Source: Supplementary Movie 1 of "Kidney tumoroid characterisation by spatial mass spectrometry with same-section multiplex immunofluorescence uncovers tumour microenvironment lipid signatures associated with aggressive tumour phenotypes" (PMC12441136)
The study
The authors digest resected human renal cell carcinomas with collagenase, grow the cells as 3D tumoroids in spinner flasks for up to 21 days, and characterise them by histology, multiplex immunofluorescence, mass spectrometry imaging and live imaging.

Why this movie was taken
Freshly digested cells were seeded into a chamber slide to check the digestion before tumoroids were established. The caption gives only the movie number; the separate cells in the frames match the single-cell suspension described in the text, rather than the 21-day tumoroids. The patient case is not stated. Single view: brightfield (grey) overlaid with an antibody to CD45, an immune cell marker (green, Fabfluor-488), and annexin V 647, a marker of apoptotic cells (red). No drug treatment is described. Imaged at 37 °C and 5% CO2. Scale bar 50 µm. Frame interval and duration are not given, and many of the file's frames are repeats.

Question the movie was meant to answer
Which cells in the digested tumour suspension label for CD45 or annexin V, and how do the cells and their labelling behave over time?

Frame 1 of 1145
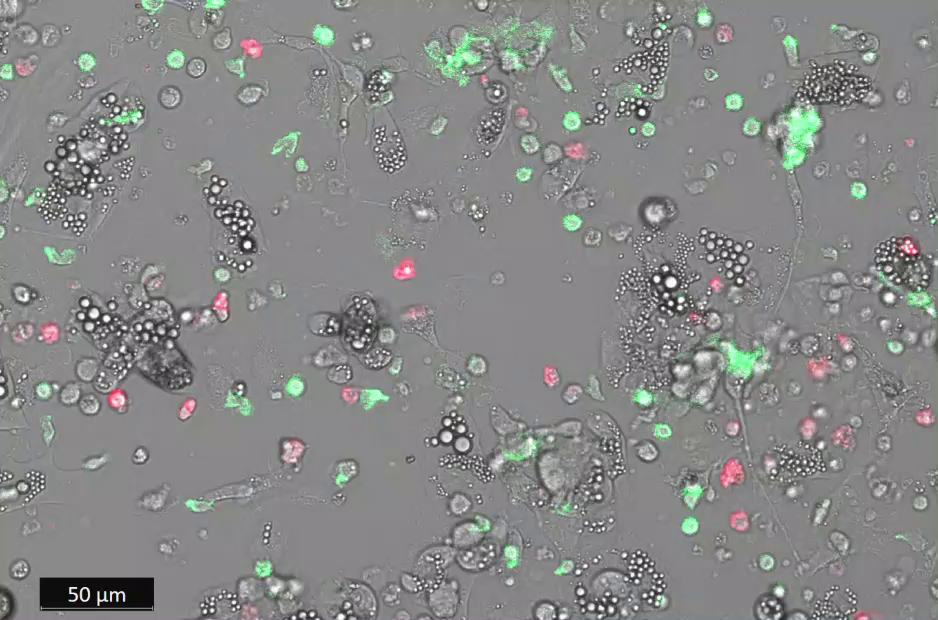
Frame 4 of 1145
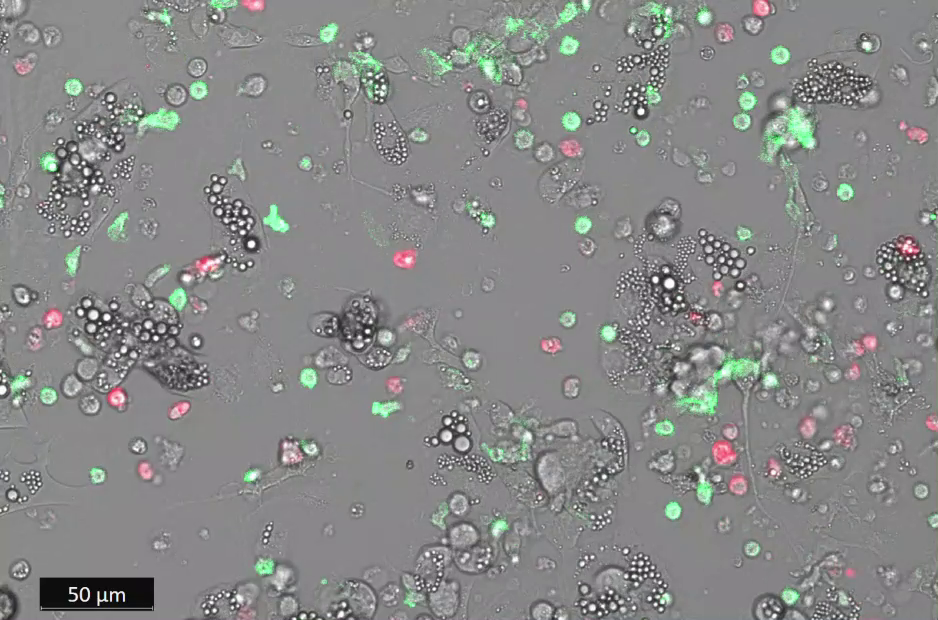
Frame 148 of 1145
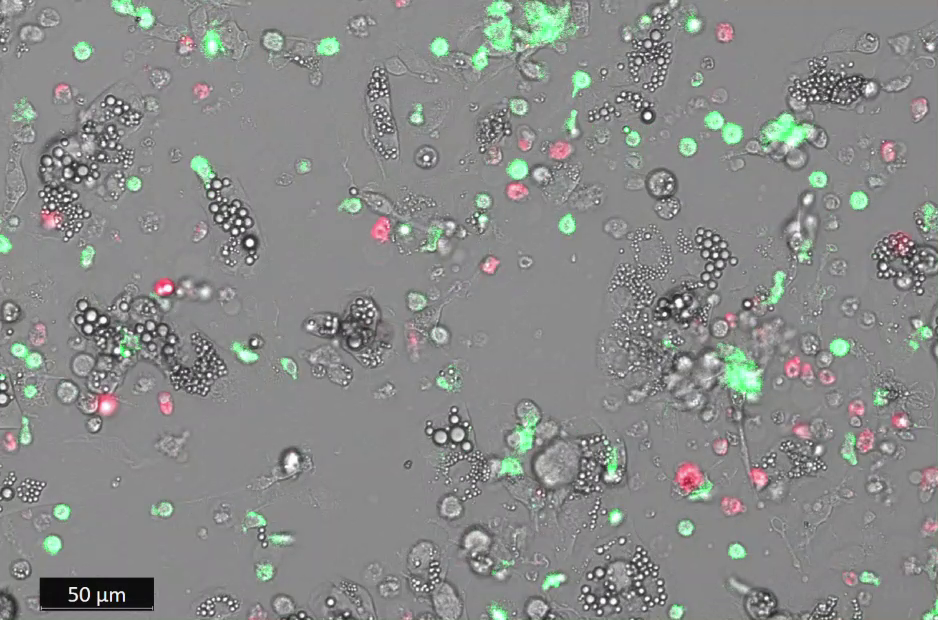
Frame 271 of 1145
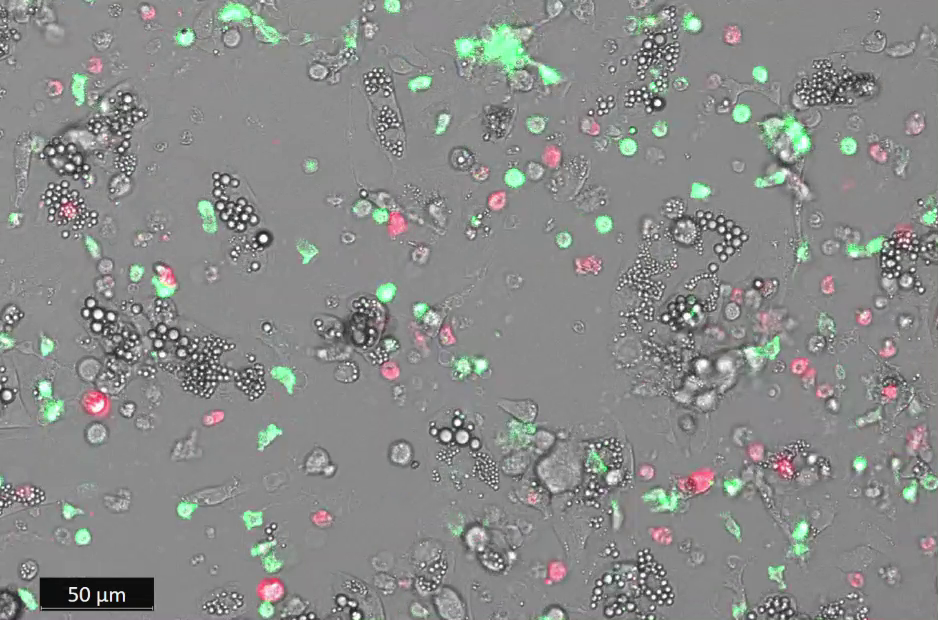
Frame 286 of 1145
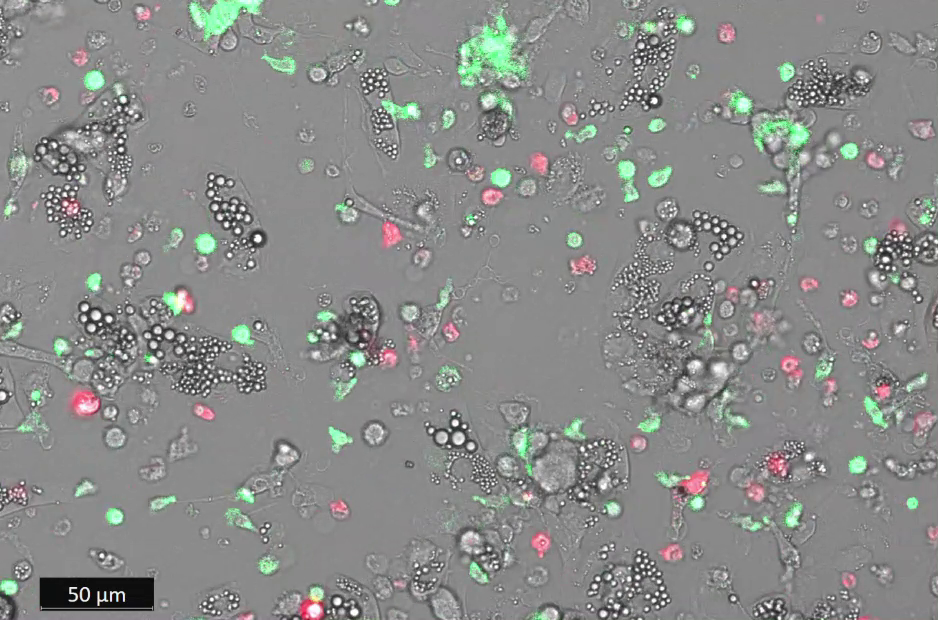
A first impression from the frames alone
An unlabelled cell pair appears to turn about once in a single direction, then locks when it docks on a droplet-filled cell. Seen in the close-ups: the smaller cell lies to the right of the larger at frame 1 (least clear), above at 4, upper left at 33, left at 66 and 98, lower left at 131, below at 148, lower right at 164, right at 196 and upper left again at 229. Read in order, this is one-directional rotation of a little over a full turn. Around 229 the larger cell touches the chain of large droplets, and the pair keeps nearly the same orientation to 1144. Established: paired epithelial or endothelial cells can rotate persistently through polarised actomyosin in culture. Inference: surviving tumour cells may form such a doublet spontaneously, with adhesion to a third cell stopping it. Alternatives: rolling of a loosely attached pair, or pushing by leukocytes, since CD45-labelled cells touch it near 98, 131 and 196. The notes do not mention it.

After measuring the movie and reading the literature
Loose round tumour-sample cell circles an anchored neighbour
In one freshly digested kidney tumour sample, one large round cell travelled about one and a third times around a smaller, stationary cell in two bursts and then stayed against a fat-filled cell; what moved it is not known, and passive jostling of a loosely tethered cell is only the likeliest guess.

One unlabelled pair among freshly digested kidney tumour cells, a large refractile round cell and a smaller droplet-bearing round cell, changes orientation early in the movie. Many file frames repeat, leaving 78 distinct moments; I measured all 20 up to frame 287 and 28 later ones. This is one pair in one movie.

The turning is real. Between frames 1 and 241 the line joining the cells turns anticlockwise by about 465 degrees in steps of at most 67 degrees. It is not smooth: a burst of about 190 degrees, a stall with small reversals, then a burst of about 285 degrees. From 257 to 467 the orientation stays near 115 degrees with the large cell against a droplet-filled cell; later it rocks between 68 and 124 degrees.

What turns differs from the first description. The small cell hardly moves (SD below 1 um), while the large cell traces a circle of 9.7 um radius centred on it. One cell orbits an anchored neighbour. That geometry, the stall and the absence of a visible sigmoid junction argue against polarised rotation of an adherent doublet, which the literature describes as turning about the shared centre.

The cause was not established. The direct test of leukocyte pushing came out against it: steps were no larger in intervals with CD45 contact than without, at three contact distances (p 0.48-0.79), although leukocytes may come and go between images. The first burst had no sampled contact at all. Indirect support comes from another loose, annexin-V+ cell that moved a median of 14 um per interval and had CD45 signal nearby in 25 of 30 moments, against 3 and 2 of 30 at two stationary annexin+ sites and 29% of random points. That shows leukocytes accompanying one moving round cell, not moving it. Passive displacement of a weakly held, tethered cell is my best guess (about 50%); active crawling of the large cell remains possible.

The single direction carries little weight. Steps treated as independent give p about 0.001, but they form two bursts, whose agreement is a coin toss, and the pair was picked from hundreds of cells. Arrest by docking is also untested: the large cell came up to the same droplets at frame 33 without stopping.

The paper's text does not mention the pair, though Fig. 3A shows it in a still; its supplementary file could not be read. Movie 2 cannot test it, and one comparison pair made no orbit. This is one well-measured event of known cell jostling or pair motion.

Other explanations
1) Active crawling or rolling of the large cell around its neighbour (about 20%). For: turning without sampled CD45 contact (1-61, 151-181); step size independent of contact; same sense in both bursts. Against: round and refractile with no visible protrusion; stalls for about four intervals. 2) Persistent self-rotation of an adherent doublet by polarised actomyosin, the first reader's idea (about 5%). Against: pivot is the small cell's centre, not the pair's centre; no sigmoid junction visible, although one is described in vitro; stall and back-steps. No inhibitor test possible. 3) The anchored small cell spins and carries the large one rigidly (about 5%). Its droplet pattern does not turn by the pair's step (correlation at that angle -0.16 to 0.30), but droplets rearrange too much for a firm exclusion. 4) Fluid drift (about 10%). Steady flow should align a tethered cell, not carry it 1.3 turns (inference); flow was not measured. Stage motion is excluded: whole-frame jumps reach about 7 px along x and cannot change a relative angle. About 10% is left undecided.

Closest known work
Nearest paper opened: PMC10259515 (passages). Sibling hair-cell pairs in zebrafish rotate up to 180 degrees around their shared centre; it reviews in vitro pair rotation as needing motility, strong adhesion and confinement, with a sigmoid junction. Same: two touching cells turn, wobble and stop. Differs, and all that is left as new: one pivot cell stays fixed while the other circles it more than once, in a dissociated human kidney tumour sample, n = 1. Abstracts seen only: PMC9943890, T84 colonies rotate without imposed confinement, many cells; PMC5847236, a model of migrating cells shoving residents, the same class as the favoured cause; PMC3945532, NK-target contact dynamics, no displacement in the part seen. Searches for ccRCC doublets and for one cell orbiting another found nothing relevant; ten searches cannot show absence.

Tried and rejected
Stage motion: rejected, relative angle and drift-corrected centres used. Angle errors from overlap at frames 1, 17, 137: hand and fitted centres give the same turn. CD45 contact predicting step size: not found at three distances. Rigid co-rotation by droplet correlation: inconclusive. Contact dependence of the roaming annexin+ cell's steps: untestable, 2 intervals without contact. My earlier 24-of-28 count for that cell came from listed moments; the repeat over 30 gives 25. Its moments were hand-picked from the detection list and identity was checked by eye only for 377-601. Timing in minutes: impossible.

